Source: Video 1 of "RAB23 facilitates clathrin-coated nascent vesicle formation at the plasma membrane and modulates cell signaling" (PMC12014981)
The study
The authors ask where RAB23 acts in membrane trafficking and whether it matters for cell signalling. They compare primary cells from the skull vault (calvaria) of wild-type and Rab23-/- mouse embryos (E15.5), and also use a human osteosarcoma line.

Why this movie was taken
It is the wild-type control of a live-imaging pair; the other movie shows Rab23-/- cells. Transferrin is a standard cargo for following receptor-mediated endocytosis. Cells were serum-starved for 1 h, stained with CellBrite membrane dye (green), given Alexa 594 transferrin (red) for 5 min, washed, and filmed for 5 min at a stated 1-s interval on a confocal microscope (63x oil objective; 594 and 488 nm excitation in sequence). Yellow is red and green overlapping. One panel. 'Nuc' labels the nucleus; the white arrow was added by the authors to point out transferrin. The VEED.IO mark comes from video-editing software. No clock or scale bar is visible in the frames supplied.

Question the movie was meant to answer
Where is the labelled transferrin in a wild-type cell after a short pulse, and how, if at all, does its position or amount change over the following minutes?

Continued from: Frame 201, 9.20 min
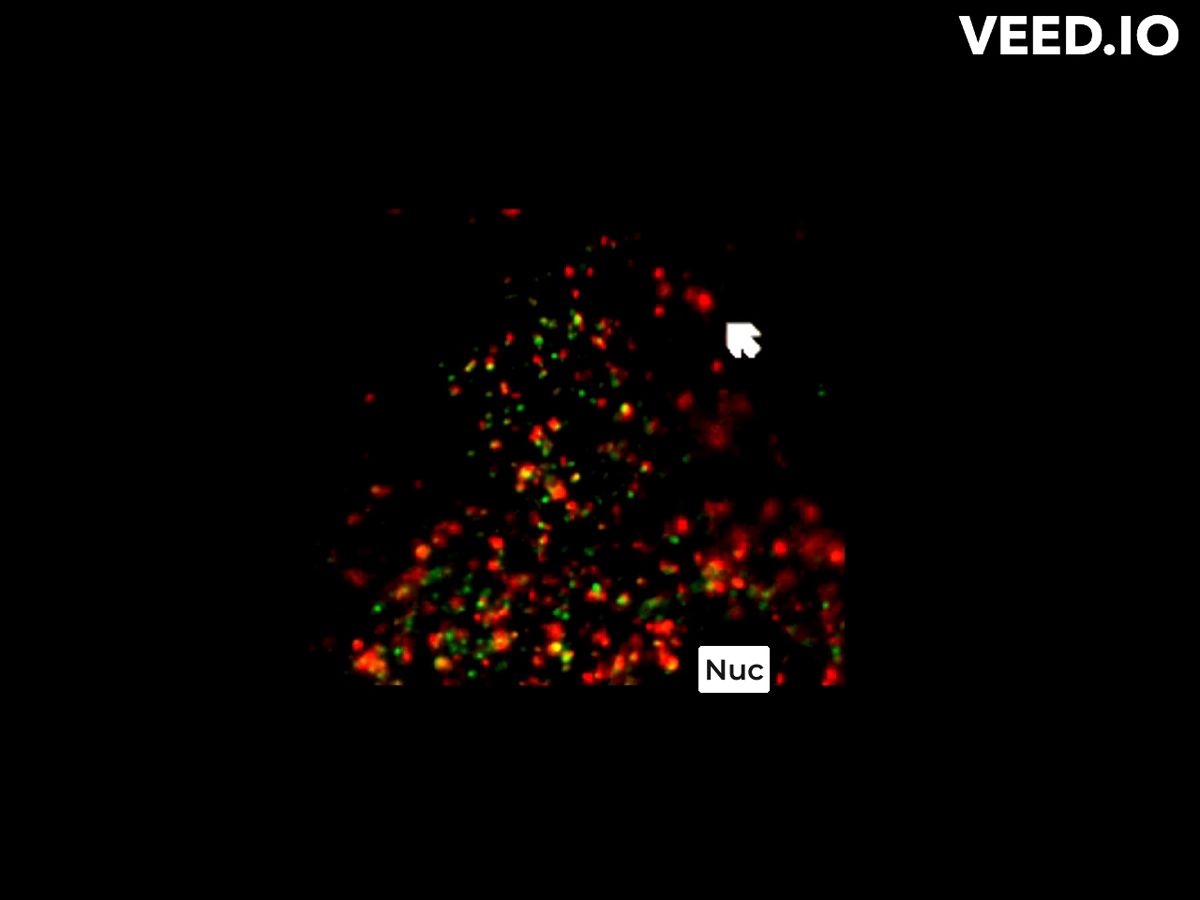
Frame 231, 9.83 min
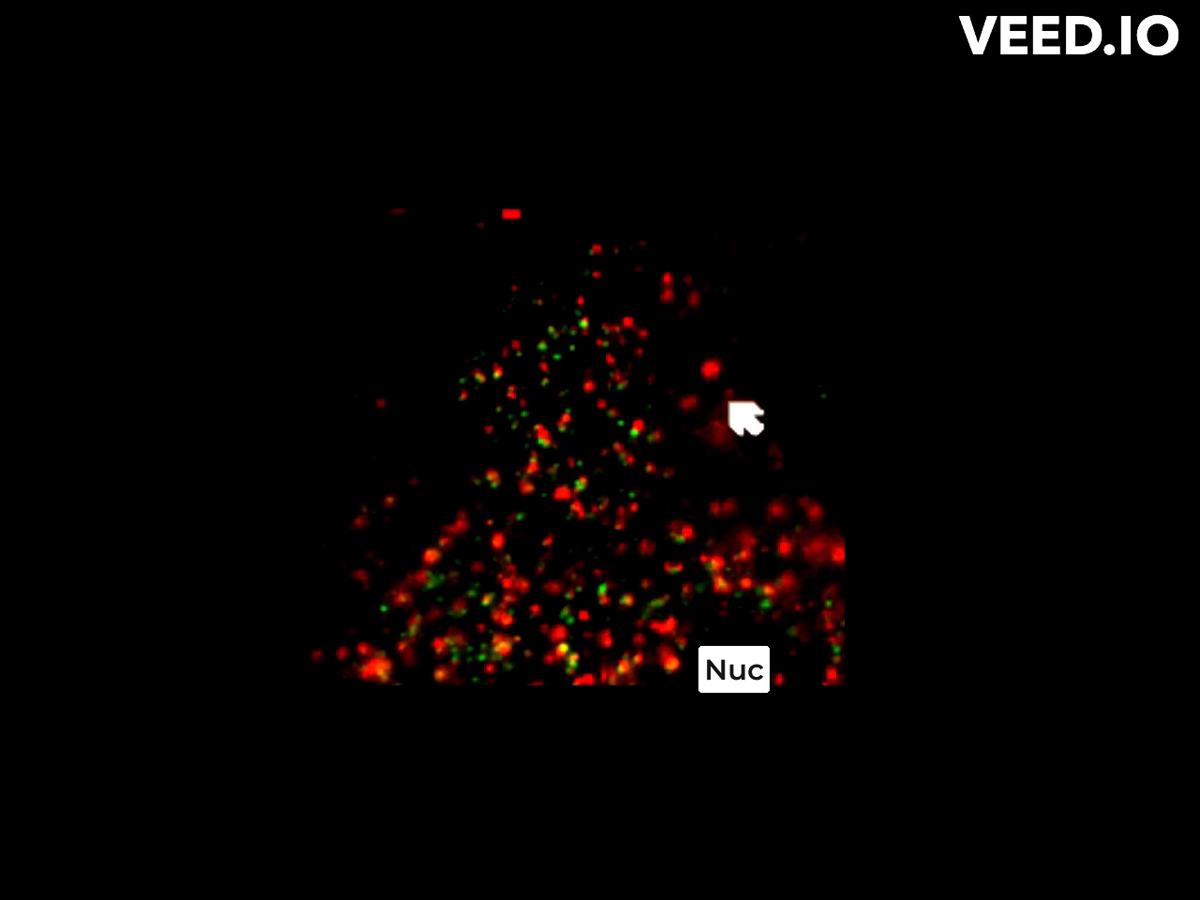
The cell carries its bright edge compartment toward the nucleus in the clearest inward run since the one in mid-cell. The body barely moves for about 18 seconds, then leaves its dim companion and advances steadily, covering about three and a half of its own diameters in the remaining 20 seconds. Neighbours do not share the movement, so dynein-driven travel from a tethered pause is a reasonable guess.

The small transferrin punctum in its path dims and shifts, then brightens a little as the body approaches. About five seconds before the end the two form a two-lobed body, and by the end a single round one. They may have docked or fused, or may simply overlap. The moving body dims partway and regains brightness at this meeting, so most of its cargo seems to be heading inward.

The persistent dual-labelled punctum resolves midway into transferrin and dye side by side, so contact now fits better than a fully shared compartment. In mid-cell, the dual-labelled body breaks into smaller, mostly transferrin-bearing puncta, while its transferrin-rich neighbour persists. The former diffuse patch stays faint, partly hidden by the moved arrow. Transferrin remains plentiful near the nucleus, so this interval shows inward transport of one compartment, not net recycling.

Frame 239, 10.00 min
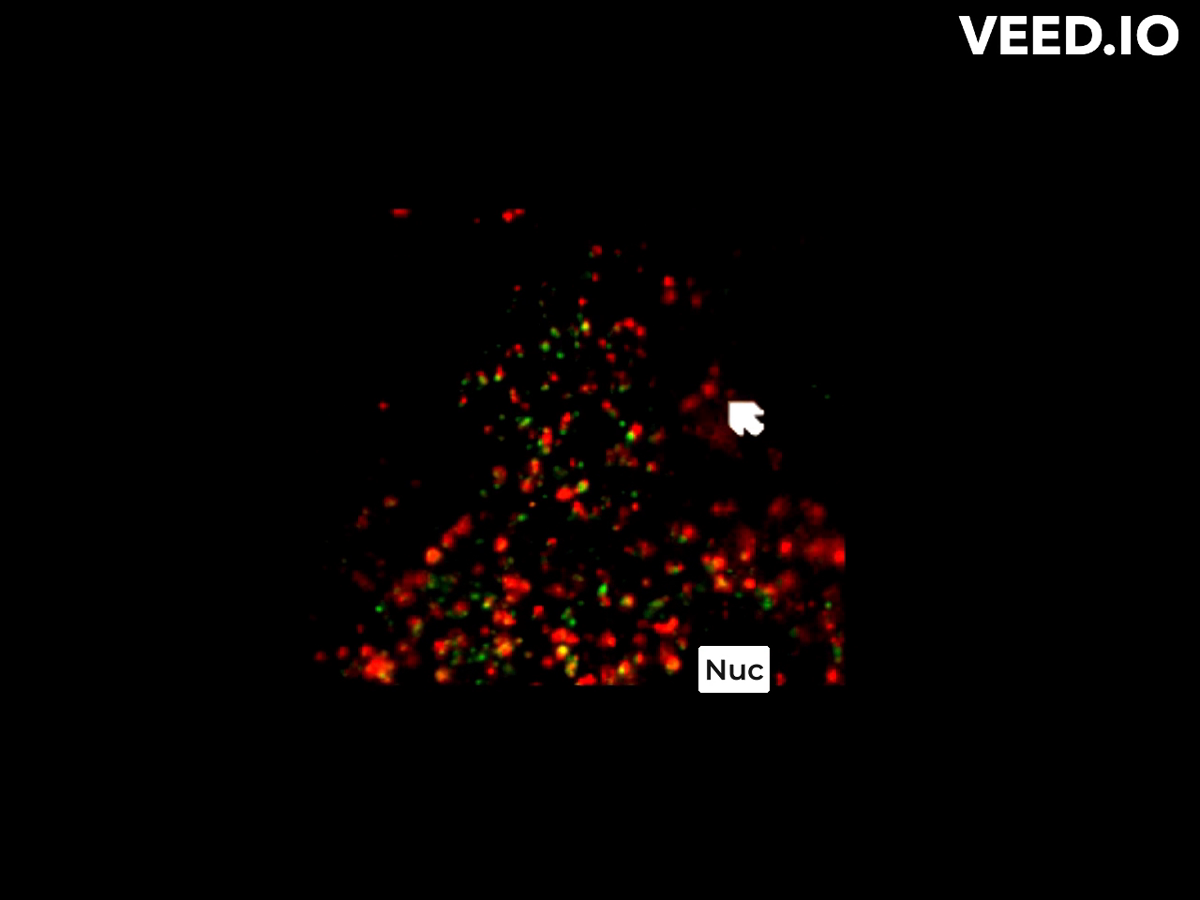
The cell pulls its newly arrived edge compartment apart, or lets it separate from the neighbour it had just met. The round transferrin body starts stretching obliquely within the first few seconds as it edges on toward the nucleus. By the end it resolves into a larger inner body and a small, faint outer one, and the inner body now lies against the long-lived transferrin body beside the former diffuse patch. Since it had only just joined the small punctum, a brief contact coming apart is the simplest reading; fission of a sorting endosome is also possible. The inner body keeps less than half of the signal the joined compartment had, so release, cargo dividing or defocus could all contribute.

Elsewhere the dual-labelled punctum keeps transferrin and dye side by side, and most mid-cell puncta only jitter. Transferrin is still abundant near the nucleus as the film ends, while the outer cytoplasm holds about two-fifths of its starting signal. This wild-type cell has shown mobile endosomes with mostly brief contacts, occasional inward or outward runs, and a periphery that empties faster than the cell centre. No release at the surface was seen, and net recycling would need counting across cells.

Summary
The wild-type cell has taken a transferrin pulse into many small compartments, and over five minutes it moves and rearranges them while its periphery empties faster than its centre. From other work, transferrin enters with its receptor, gives up its iron in early endosomes and returns to the surface directly or through recycling endosomes, often near the nucleus [PMC4571095]. At 5.00 min it already fills puncta from the thin periphery to the nucleus, partly overlapping internalised-looking CellBrite. Most compartments jitter, as if tethered, with occasional directed moves: outward near 5.34, 5.95 and 8.85, the second soon reversed; along the margin near 6.1; inward at 6.7–7.0 (about seven body diameters in 15 s) and 9.45–9.83 (about three and a half in 20 s), probably on microtubules. Near 5.7–5.9 a CellBrite-rich tubule with a transferrin tip stretches toward the edge and breaks. Contacts form and break within seconds to tens of seconds. Distinct images come only about every 2.5 s on the labelled timescale, so faster steps are missed. By 10.00 min, transferrin signal is about 40% lower overall and CellBrite about 80% lower.

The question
The movie answers much of it. At 5.00 min transferrin lies in discrete puncta throughout the visible cytoplasm, densest toward the nucleus, and most is probably endosomal, although surface-bound transferrin cannot be excluded. Its distribution then changes in two phases. Until about 6.2 min the outer cytoplasm holds its signal while the perinuclear region dims by more than a quarter, perhaps through focus or bleaching. From then on the outer cytoplasm falls to about two-fifths of its starting level, while the perinuclear region changes little after 6.85 min, so the average transferrin signal ends about a tenth closer to the nucleus. Uniform bleaching would not give this pattern. Inward transport, recycling from the edge, or both would, and single bodies are seen running inward. CellBrite also fades most at the periphery, so focal change may add to it.

The companion films point the same way. In the segmented peripheral films, transferrin falls by roughly half in wild type but only by about an eighth in Rab23-/-; in the two-colour Rab23-/- film total signal falls, but its average position does not move toward the nucleus. No surface release was seen, and one cell per film cannot establish a rate.

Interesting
A membrane tubule near the edge (5.7–5.9) carries mostly dye and little transferrin, appears to bridge two compartments, and breaks within seconds. It could be sorting membrane away from cargo, or a tether-like contact. I am confident of the strand, unsure of its role. Faster imaging with a sorting-nexin or RAB4 marker would test it.

CellBrite fades far more than transferrin, and does so similarly in the Rab23-/- film, so bleaching is likeliest, though membrane leaving by a different route is possible. Cells fixed at matched times without prior illumination, or with the fluorophores swapped, would separate these.

Dye-bearing and transferrin-bearing compartments repeatedly touch and part, as at 5.46, 6.7–7.0 and 8.57–9.20. This could reflect brief tethering, or transient fusion passing little cargo. I am moderately sure contacts are short, but unsure of their nature. Simultaneous two-channel, fast volumetric imaging with EEA1 or RAB5 markers, and tether depletion, would test this.

